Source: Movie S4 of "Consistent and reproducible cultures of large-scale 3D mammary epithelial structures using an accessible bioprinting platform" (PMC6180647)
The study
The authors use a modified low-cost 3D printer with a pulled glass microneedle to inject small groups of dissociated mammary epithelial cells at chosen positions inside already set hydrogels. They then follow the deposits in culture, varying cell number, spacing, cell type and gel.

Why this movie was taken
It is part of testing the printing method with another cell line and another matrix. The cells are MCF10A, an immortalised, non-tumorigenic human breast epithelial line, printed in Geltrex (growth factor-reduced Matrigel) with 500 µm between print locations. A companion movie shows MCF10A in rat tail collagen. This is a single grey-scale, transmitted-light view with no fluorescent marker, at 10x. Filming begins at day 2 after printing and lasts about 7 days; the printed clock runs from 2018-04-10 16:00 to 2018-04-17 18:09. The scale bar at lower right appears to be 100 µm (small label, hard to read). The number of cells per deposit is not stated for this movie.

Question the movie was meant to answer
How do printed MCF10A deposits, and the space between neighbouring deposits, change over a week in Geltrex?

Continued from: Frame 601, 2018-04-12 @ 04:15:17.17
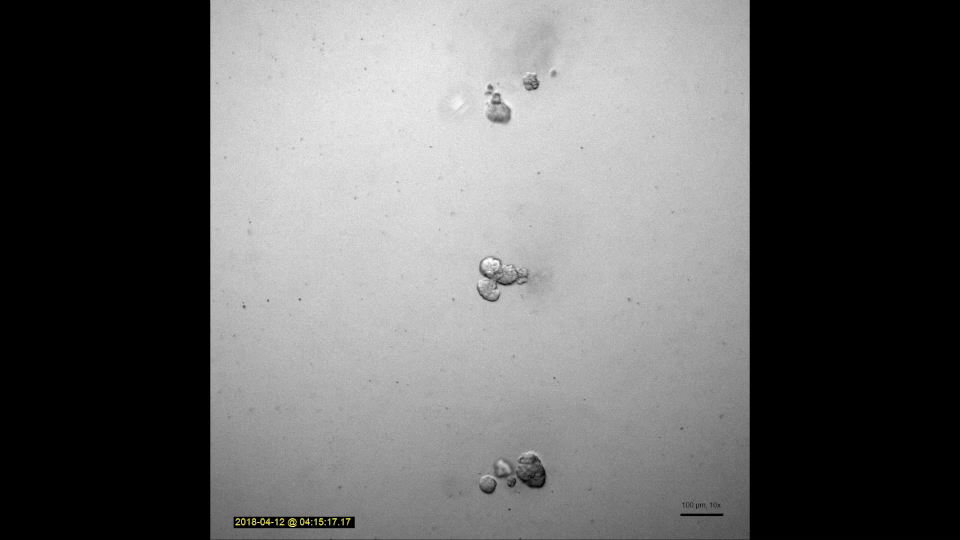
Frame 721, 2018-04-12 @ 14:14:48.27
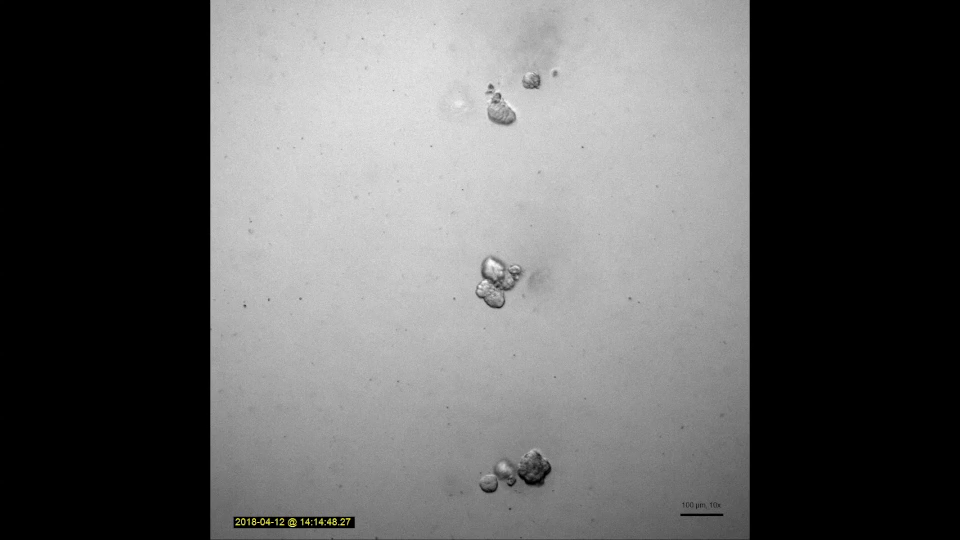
The mid-field MCF10A aggregate reorganises over ten hours by drawing in one end while extending another. Its small tail, which I had described as staying put, shortens by about 15 µm and folds toward the upper lobe, mostly after 09:15. The lobe facing the lower cluster fills its indentation by 06:00, bulges sideways by 09:15 and becomes two-lobed by 14:14, its tip advancing about 15 µm. Junctional tension probably gathers the tail while cells push or pull through laminin at the opposite side. At under 2 µm per hour, with a blunt tip, this is not evidence of directed migration.

The aggregate also grows. Its projected area rises by about a tenth here and is now roughly twice that of day 2, so cells are probably dividing although no single division is resolved. The upper lobe blurs as it enlarges, so a shift in depth adds to this interval's figure.

The lower cluster rounds, raises a side lobe by 12:29, then becomes broadly knobbly with little change in area. In the upper deposit, the larger body elongates obliquely as its cells rearrange. The intervening gel remains free of cells.

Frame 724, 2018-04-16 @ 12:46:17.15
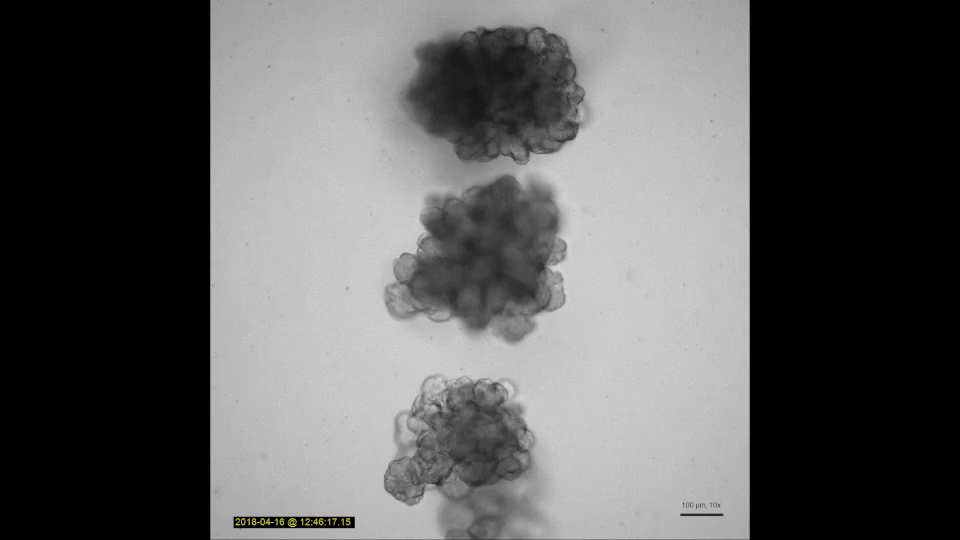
Over the nearly four unseen days since the last frame, sustained division has probably turned small MCF10A groups into large multicellular masses. The bodies, at most about 120 µm long before, now span roughly 300–430 µm. If these are the same deposits and the masses are solid and round, the middle one has some forty times the volume of the earlier aggregate, or about five doublings, one every 18 hours. The volume doubling implied by its area growth over the two filmed days was nearer 30 hours. Either division sped up, or separate and out-of-focus groups in each deposit fused into one mass. The framing may also have changed, so individual identities are uncertain.

Each mass is a packed collection of rounded lobes about 45–65 µm wide, not one smooth acinus. Cells probably proliferate in many locally cohesive groups, with laminin and cadherin contacts keeping each lobe rounded. The dark cores reflect thickness and scattering; neither cell death nor lumens can be judged here.

Centres lie about 380 and 410 µm apart, little changed from about 390 and 440 µm, but the apparent gaps shrink from roughly 300–330 µm to 30 and 80 µm. Outward growth explains this better than migration toward neighbours. The three main masses remain unbridged, while a blurred fourth overlaps the lowest in projection, so contact there is unproven.

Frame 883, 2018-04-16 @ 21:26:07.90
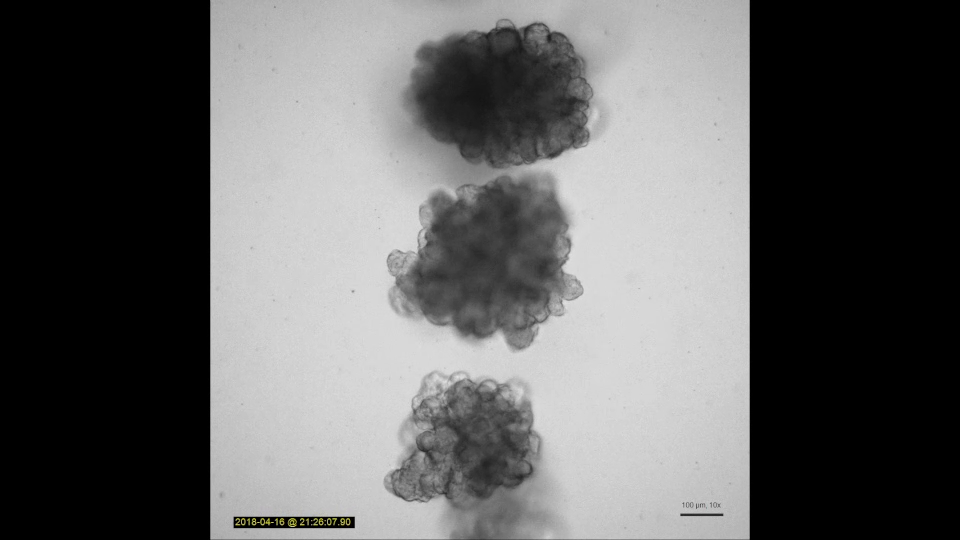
The MCF10A masses continue to expand into the space between them while their surface lobes reorganise. Over almost nine hours the upper and middle masses each gain roughly a tenth to a sixth in projected area. The apparent gap between them narrows from about 30 to 15 µm, and that between the middle and lower masses from about 80 to 50–55 µm. The masses' centres hardly move once shared drift is removed, so outward growth and local lobe extension explain the narrowing better than migration of whole masses. Proliferation probably supplies much of the expansion, although no division is resolved and lobe rearrangement or focus contributes.

In the middle mass, several clefts fill as neighbouring lobes join a more continuous edge, while one side lobe projects about 30 µm farther, with a blunt point from about 18:35. The lower mass draws its rounded corner lobe into a broader, lumpy edge. Cadherin adhesion and cortical tension probably merge some lobes while matrix traction or crowding pushes others out. The three main masses remain unbridged; the blurred fourth is less distinct, so its contact with the lowest is still unproven.

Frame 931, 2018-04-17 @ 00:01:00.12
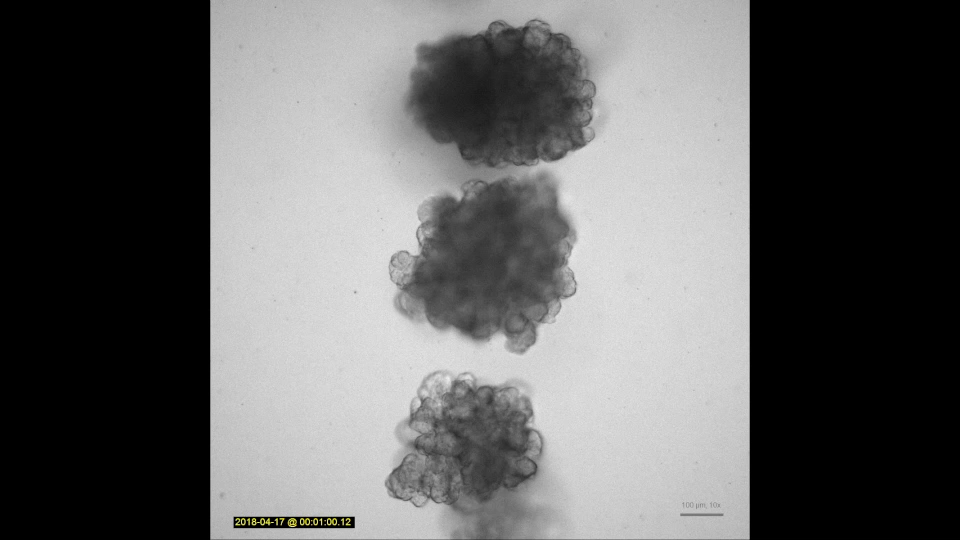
The MCF10A masses now mostly remodel their surfaces, with little net growth resolved over these two and a half hours. The middle mass draws back the side lobe that stood out last time: its angular tip rounds within about 30–50 minutes, then the lobe withdraws roughly 15 µm. That lobe's extension was therefore reversible, so it should not be counted as lasting outward growth. Cortical tension and cadherin adhesion probably pull its cells in, as in the small clusters days earlier. On the opposite side, a narrow, irregular lobe becomes broader and rounder with internal outlines visible, through regrouping or cell division; neither is resolved.

In the lower mass, the corner region gathers into rounded lobes with a sharper cleft behind it, while a far-side lobe bulges outward, so lobes are forming as well as merging.

The middle mass's basal lobe extends several micrometres, narrowing the lower gap to about 40–45 µm. The upper gap barely changes, and the three main masses remain unbridged.

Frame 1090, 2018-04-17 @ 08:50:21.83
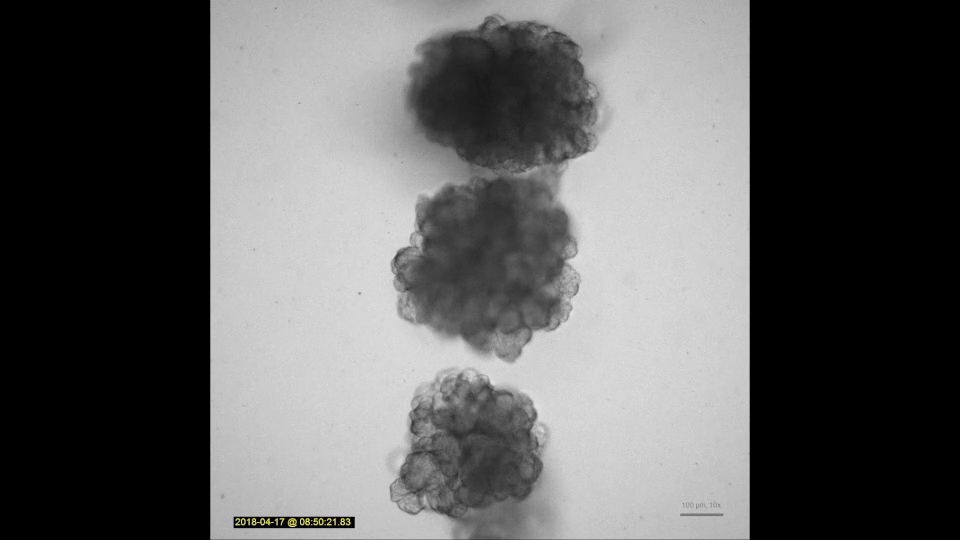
The MCF10A masses keep closing the space between them, and the upper and middle ones now appear to meet. From about 04:30, the middle mass's blurred corner reaches the upper mass's underside, where a small lobe descends by 05:50. The cells there lie at different depths, so overlap could mimic contact, and no shared junction or fusion is resolved. The upper mass's lower edge advances about 10 µm beyond shared drift, probably through proliferation and crowding.

The middle mass's basal lobe merges with its neighbour by 01:30, shifts sideways, then extends mainly after 05:50, ending about 15 µm farther out with a blunt point. The vertical gap below falls to roughly 20 µm, still cell-free. Meanwhile its narrow-necked side lobe subdivides by 03:00, then settles into a broader, tighter base, consistent with cadherin adhesion and cortical tension.

In the lower mass, a corner lobe stretches into a short, blunt finger by 04:30, rounds up by 07:20 and partly blends back. This again looks like reversible group movement rather than invasion by single cells.

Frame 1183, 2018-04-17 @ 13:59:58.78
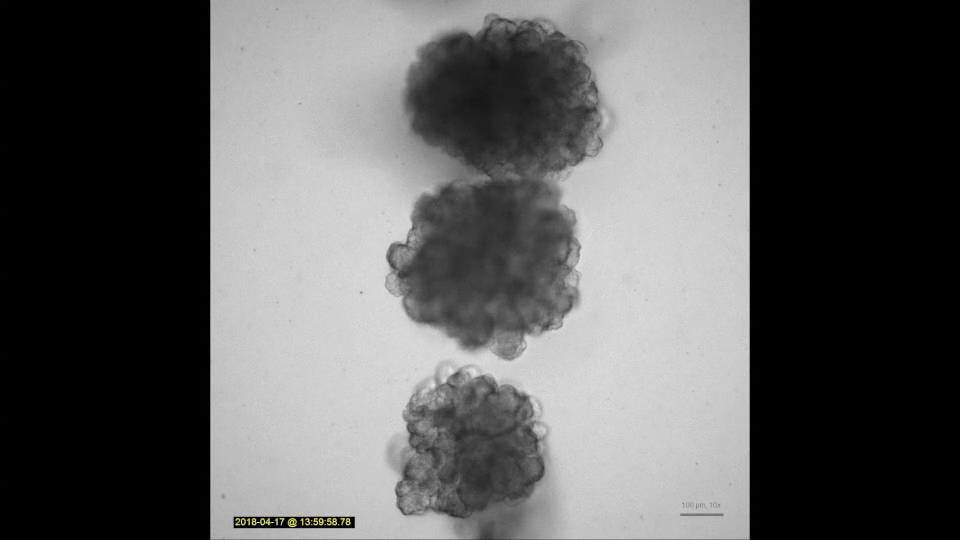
The upper and middle MCF10A masses press closer together, and the thin clear strip that remained between most of their facing edges is largely gone by 14:00. The upper mass's underside advances about 10–15 µm beyond the slight shared drift, and its outer side also bulges. Proliferation and crowding probably drive this. The meeting edges still blur at different depths, so contact looks more likely than before, but a shared junction or fusion remains unproven.

The middle mass stops extending its basal lobe: the blunt point rounds into a smooth dome by about 11:30 and makes no lasting advance, as cortical tension would produce. Its side group separates into two rounded lobes, the upper one distinct by 11:30 and the lower one filling out later, which fits regrouping or growth.

In the lower mass, the corner draws in by roughly 15–20 µm and breaks into smaller knobs, while an out-of-focus lobe rises from the top by 11:30. The lower gap narrows slightly but stays cell-free.

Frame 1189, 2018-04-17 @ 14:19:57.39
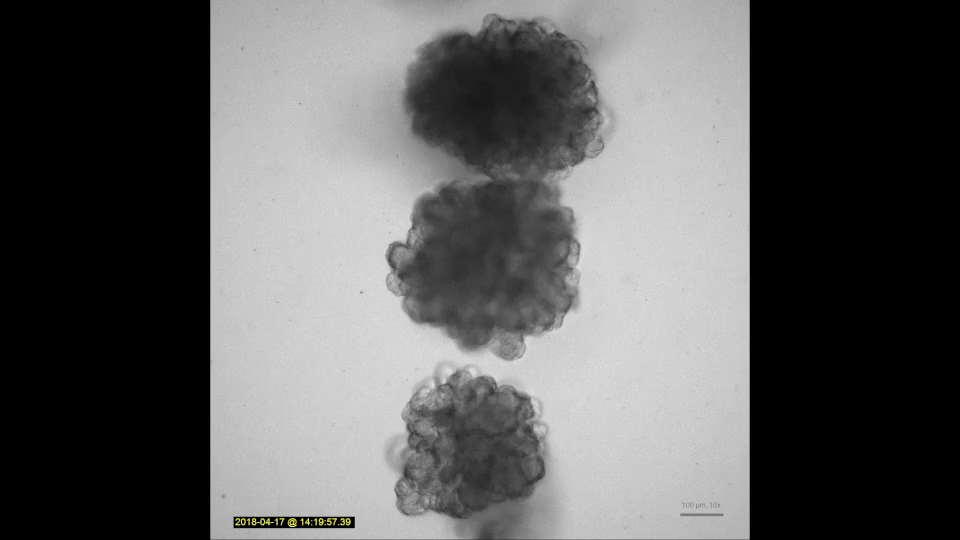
The MCF10A masses change little in these twenty minutes, as expected when lobes remodel over tens of minutes to hours and growth takes longer still. The upper and middle masses stay pressed together along the same stretch, with no measurable advance by either. Their meeting edges keep their places but remain blurred, so contact that lasts is plausible while a shared junction or fusion is still unproven. The brief loss of contrast across the whole field at 14:10, cell-free gel included, is an imaging change and not a cellular response.

Small surface groups may still be adjusting. A lobe on the upper mass's lower outer side looks rounder and more distinct, and the knobs at the lower mass's corner separate slightly more clearly. Cortical tension rounding locally adherent cells would fit, but a slight focus change could produce the same look. The middle mass's basal dome holds its position, and the gap below it stays cell-free.

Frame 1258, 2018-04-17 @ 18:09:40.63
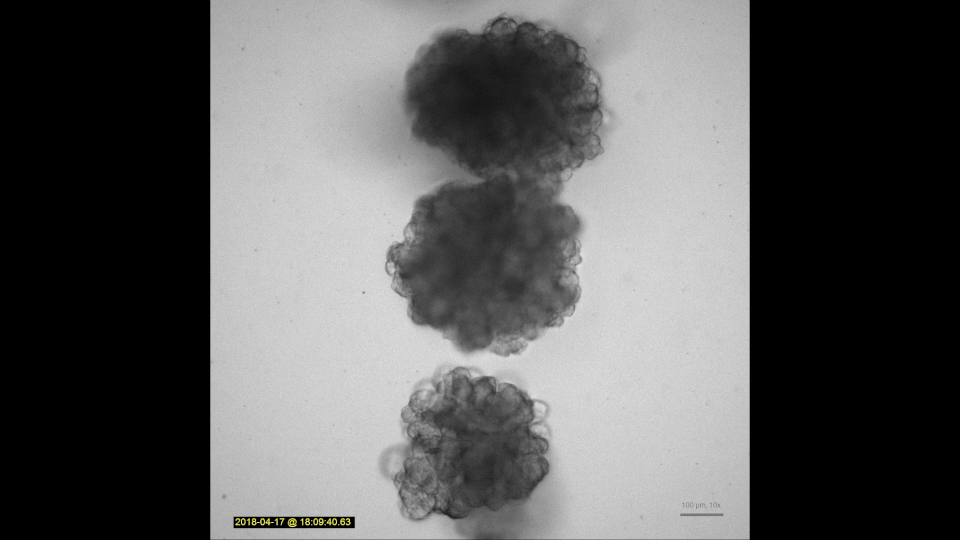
The MCF10A cells of the middle mass draw protruding groups back in. The basal dome shrinks from about 15:40 and is a shallow, knobbly cap by 18:09, having withdrawn roughly 10 µm, so the lower gap reopens slightly. The two side lobes also lose their separation and become a row of smaller knobs by about 17:30. Junctional adhesion and cortical tension probably pull these cells in, though focus may contribute; a lobe near the upper mass rounds outward meanwhile.

The upper and middle masses stay pressed together, and their facing edges now look continuous along part of the contact. This strengthens the case for lasting contact, but shared junctions remain unproven. In the lower mass, corner knobs gather into a broader group and the opposite side bulges slightly.

The week thus ends with enlarged masses, probably grown mainly by division. Even over the last 29 hours the upper and middle masses gained roughly 25–40% in projected area. One pair apparently meets by expansion, while the lower mass keeps a clear gap from the middle one and still overlaps out-of-focus material on its far side. No dispersing single cells are visible.

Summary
MCF10A cells adhere to one another, probably through cadherins, and grip Geltrex's laminin through integrins. Junctional and cortical tension reshape each group while division probably enlarges it.

From 10 April 16:00, day 2, the deposits were small, unequal groups, at most about 90 µm long, with empty gel between them. Through 12 April 14:14 they remodelled and grew in place. Lobes emerged, persisted for hours and were often drawn back in. The upper aggregate extended, then split into rounded lobes, and its projected area roughly doubled in 46 hours. No division was resolved, and no group migrated to a neighbour.

No frames cover the time between then and 16 April 12:46, when lobed masses roughly 300–430 µm across filled most of the spacing. Sustained proliferation is the likeliest cause, but the increase is faster than the filmed pace, so fusion of nearby groups may have contributed. On 16–17 April the upper and middle masses gained another 25–40% in area, closed a gap of about 30 µm and apparently met from about 04:30 on 17 April. The lower mass kept a gap from the middle one while surface lobes kept extending and retracting.

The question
The movie answers this partly. Printed MCF10A deposits grow from small clusters into large, lobed masses, and the space between them shrinks mainly because their edges expand; mass centres stay roughly 400 µm apart. No single cells disperse and no cellular strands bridge the gel. In the companion collagen movie, by contrast, MCF10A deposits already have pointed strands and loose cells in the gaps at day 4, and later form a continuous, branching cord. The matrix therefore probably decides whether deposits join by outgrowth of strands or by bulk expansion.

The 10 April 16:00 and 11 April 22:45 frames show isolated groups; 16 April 21:26 shows narrow gaps; 17 April 18:09 shows one apparent contact and one remaining gap of about 30 µm. A blurred fourth mass overlaps the lower one, with contact unproven. The unseen days and the changed field on 11 April leave deposit identities and the main growth phase uncertain. Without markers or depth, overlap cannot be separated from true fusion.

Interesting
1. Late masses consist of many rounded lobes, about 45–65 µm wide, rather than one smooth acinus. In other work, scattered MCF-10A cells make separate spherical acini that stop enlarging after about day 12 and average 66 µm at day 20 (PMC2666639). Each lobe here is close to that size, so crowded cells may build acinus-like units that keep growing together. The lobing is clear; polarity, lumens and later arrest are unknown. Stain laminin, polarity proteins and Ki-67 in optical sections, and vary starting cell number.

2. Lobes repeatedly extend and retract over hours, in both early clusters and late masses, without lasting invasion. Tension and adhesion may hold moving groups in check. I am confident of the reversibility, but not its cause. Track labelled nuclei, inhibit myosin II or block E-cadherin, and watch whether lobes persist or escape.

3. The upper and middle masses meet broadly, yet a notch still marks their boundary. They may be touching across remaining matrix instead of sharing tissue. Contact is likely; fusion is uncertain. Print differently labelled cells in neighbouring deposits, then image mixing, E-cadherin and laminin at the interface in three dimensions.

